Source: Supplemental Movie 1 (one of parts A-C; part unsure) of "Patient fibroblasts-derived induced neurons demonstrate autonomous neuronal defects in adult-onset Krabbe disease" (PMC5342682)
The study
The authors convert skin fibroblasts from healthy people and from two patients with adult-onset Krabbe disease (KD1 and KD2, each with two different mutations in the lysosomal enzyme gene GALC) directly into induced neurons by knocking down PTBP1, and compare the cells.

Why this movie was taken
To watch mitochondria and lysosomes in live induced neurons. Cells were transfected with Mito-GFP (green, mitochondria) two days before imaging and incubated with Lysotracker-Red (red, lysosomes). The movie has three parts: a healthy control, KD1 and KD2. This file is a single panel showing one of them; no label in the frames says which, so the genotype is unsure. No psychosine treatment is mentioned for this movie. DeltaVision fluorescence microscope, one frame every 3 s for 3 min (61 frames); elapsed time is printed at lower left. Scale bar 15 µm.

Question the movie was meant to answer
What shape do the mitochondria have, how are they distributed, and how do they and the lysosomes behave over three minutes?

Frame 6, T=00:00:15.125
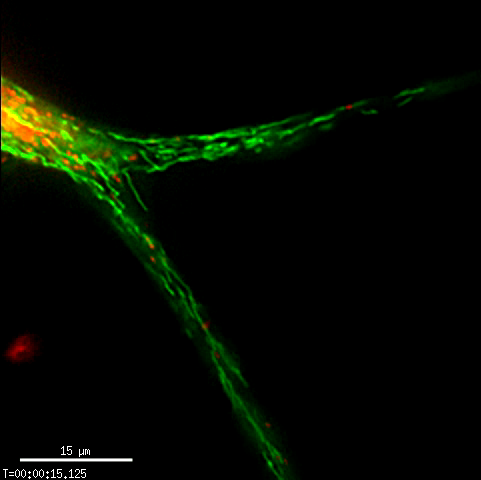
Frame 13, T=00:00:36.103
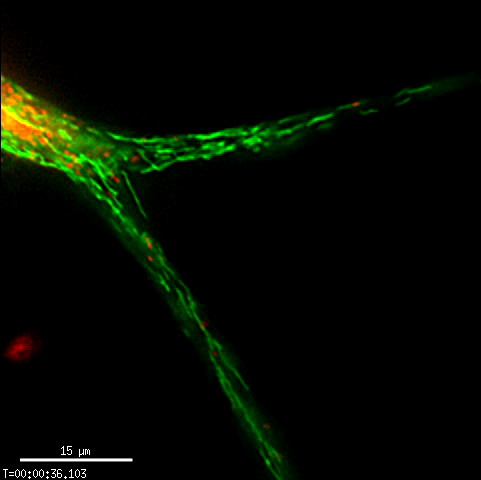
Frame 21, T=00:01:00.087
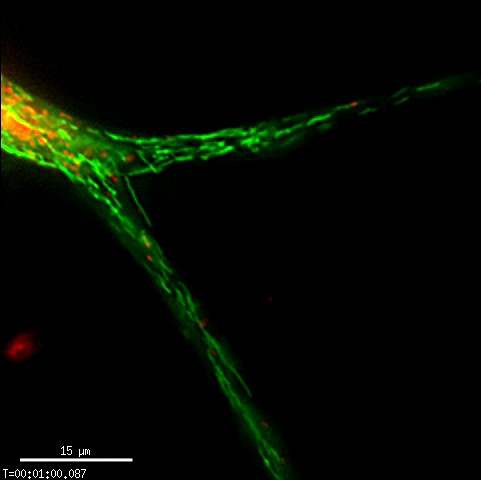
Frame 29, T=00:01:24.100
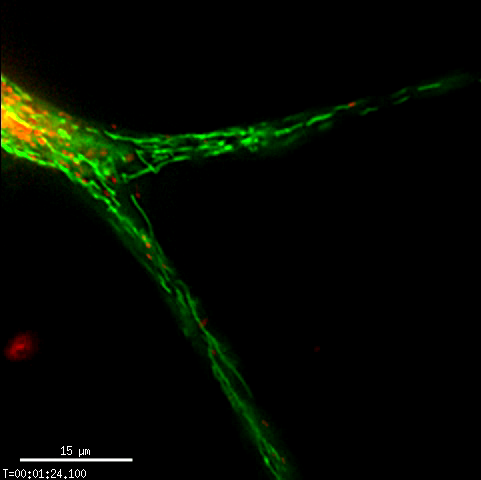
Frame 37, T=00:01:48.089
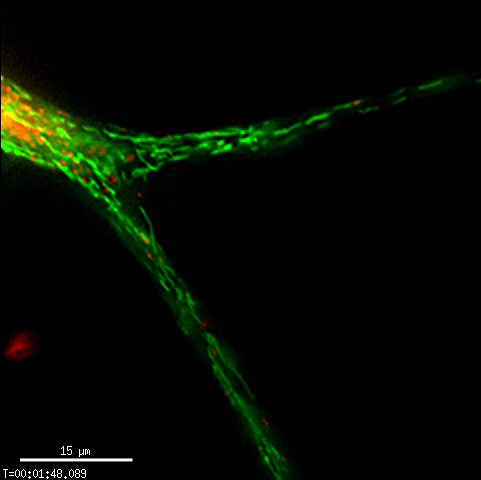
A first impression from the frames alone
Two mitochondria meet end to end for roughly 20-25 s, then separate in opposite directions and leave a knob: possible kiss-and-run contact or transient fusion. Seen: the neighbour's tip extends toward the cell body and reaches the rear of the thin mitochondrion by about 0:51. The two ends stay together or overlapping until about 1:15. By 1:21 the thin mitochondrion's rear has jumped outward and a bright knob or small ring sits on the neighbour's tip; the neighbour's tip then turns into short hooks and pulls back. The notes treat the extension and the release as separate events, but their order and location suggest they are linked. Known: brief mitochondrial fusion followed by separation occurs in other cells and lets matrix content mix. Inference: the approach may have led to transient fusion or a sticky contact, and the knob may be a piece handed over or the recoiled end of a stretched bridge. One GFP colour cannot separate touching from fusion.

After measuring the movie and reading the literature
A mitochondrion snaps and leaves its tail behind
Once, in one living induced neuron, a thin mitochondrion whose rear end lay against or under a neighbour broke about 1.3 micrometres from that end; the long part slid away and the short tail stayed beside the neighbour.

The limits first: this is one event in one cell, seen in one focal plane with one green colour. Fusion, membrane attachment and matrix exchange cannot be tested in it. No repeat was seen in two other cells, sampled every fourth frame.

The first reader saw something real but misdescribed the key step. In the web between two processes of this induced neuron (probably the healthy control; inferred from file order and legend) lies a thin mitochondrion between 7 and 8 µm long. A neighbour on the edge of the upper process comes into view along a path that crosses just above its rear.

They do not meet end to end at 0:51: the bright tips are then still more than 1 µm apart. From about 0:57 the neighbour's dimmer continuation runs past the rod's rear, making a T. A dark dip remains at the junction until frame 24 and fades in frames 25-26. Clear apparent joining thus lasts 3-6 s, close apposition at most about 24 s. Overlap along the line of sight is a recognised source of false junctions.

At frame 27 (about 1:18) the rod breaks. The gap opens inside it, about 1.3 µm from its rear, not at the junction. Its length falls in one step by 9-12 pixels at three thresholds, against a frame-to-frame spread of about 1 pixel; the piece left beside the neighbour is 9-10 pixels long. The 'knob' is thus mostly or wholly the rod's own tail. Front and rear then move outward together, the rear at about 0.18 µm/s, while the neighbour draws back only about 18 s later.

The simplest account is fission near the end of a mitochondrion whose tail was held. The standstill before the break and joint movement after it fit a tether (inference). But the standstill began at about frame 18, before the neighbour arrived, and the length had already levelled off. The neighbour may therefore be a bystander. Transient fusion is possible, not shown; in cortical neurons one contact in 14 fuses. Lysosome signals lay 0.9-1.9 µm from the cut.

The source paper's passages, Figure 6 and supplement give fragmentation and mean speeds, not single events. Fusion followed by fission, tip-to-side events and tension-driven cutting of a tail are published. What remains is one example in which the cut falls away from the meeting point and the tail stays by the neighbour. Photoactivated matrix label with fast z-stacks would decide it.

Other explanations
1) Overlap at different depths, with an unrelated fission near the rod's end (about 0.45; same break, no link to the neighbour). For: one plane, a dimmer continuation of the neighbour, junction dip until frame 24, stall before arrival. Against: junction brightens just before the break and the tail stays by the neighbour for at least 5 frames; neither is decisive. 2) Simple kiss-and-run, separating where they met (about 0.1). For: apparent continuity in frames 25-26. Against: the break is about 1.3 µm from the junction and the rear piece stays. 3) The knob is the neighbour's recoiled tip or a stretched bridge (about 0.1). For: the knob brightens after the break, and neighbour signal may be included. Against: the piece is already the rod's own rear in frame 26, and the rod's length drop matches it. 4) The rod's middle dips out of focus without fission (about 0.05). Against: the gap keeps widening and both parts move apart. 5) A lysosome marks the cut (about 0.1; compatible with others). For: a lysosome appears alongside at frames 22-24. Against: 1.9 µm away, and the faint spot 0.9 µm. Matrix transfer: neighbour signal per column 511-531 in frames 24-26 and 527-580 in 27-31 gives no decision; the jump to 799 at frame 33 coincides with the tip shortening or coming into focus.

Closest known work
Nearest: PMC10998583 (opened, passages): tail-autotomy fission, a thin tail pulled out and cut, driven by tensile force, 6-14% of natural fissions. Same: a terminal piece is cut off. Differs: that tail is a thin tubule from a bulkier body; here a uniform rod breaks beside a neighbour. PMC3359327 (opened, passages): fusion followed by fission in HeLa and MEF at 15 s steps, frequency 0.24 in HeLa. Same: meeting then separation within a minute. Differs: cell type; no tail left behind in passages read. PMC3486901 (opened, passages): tip-to-side fusion and fission are standard events, and overlay along the optical axis gives false junctions; both apply. PMC4798454 (opened, abstract-length): in cortical neurons fission typically follows fusion, and one contact in 14 fuses. PMC9626967 (opened, passages): review; transient fusions exchange matrix and are nearly half of fusions. PMC2771091 (Liu 2009): not available. PMC8429648, PMC9314359: abstracts only. Left as new: only the place of the cut, about 1.3 µm from a meeting point with the tail staying by the neighbour, in one event.

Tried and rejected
End-to-end meeting at 0:51 (bright tips still 1.2-1.5 µm apart). Contact of 20-25 s as a measured value (upper bound only). Immediate separation in opposite directions (the neighbour pulls back about 18 s later). Lysosome at the cut. Proof of matrix transfer by intensity (no power). Stage drift (small). Front tracking: the absolute-threshold tracker lost the dim front and showed no movement to frame 32; relative thresholds show it moving by frame 29. After frame 30 the front enters the lower process and traces are unreliable, so lengths after the break use frames 28-29; at the strictest threshold the remnant shrinks further to 36 px by frame 34, which may be front loss or real shortening. Knob box integral includes the neighbour and was not used for conservation. Pixels at the bundle side (x<120) were excluded from the connectivity test, so a link through the bundle is untested.

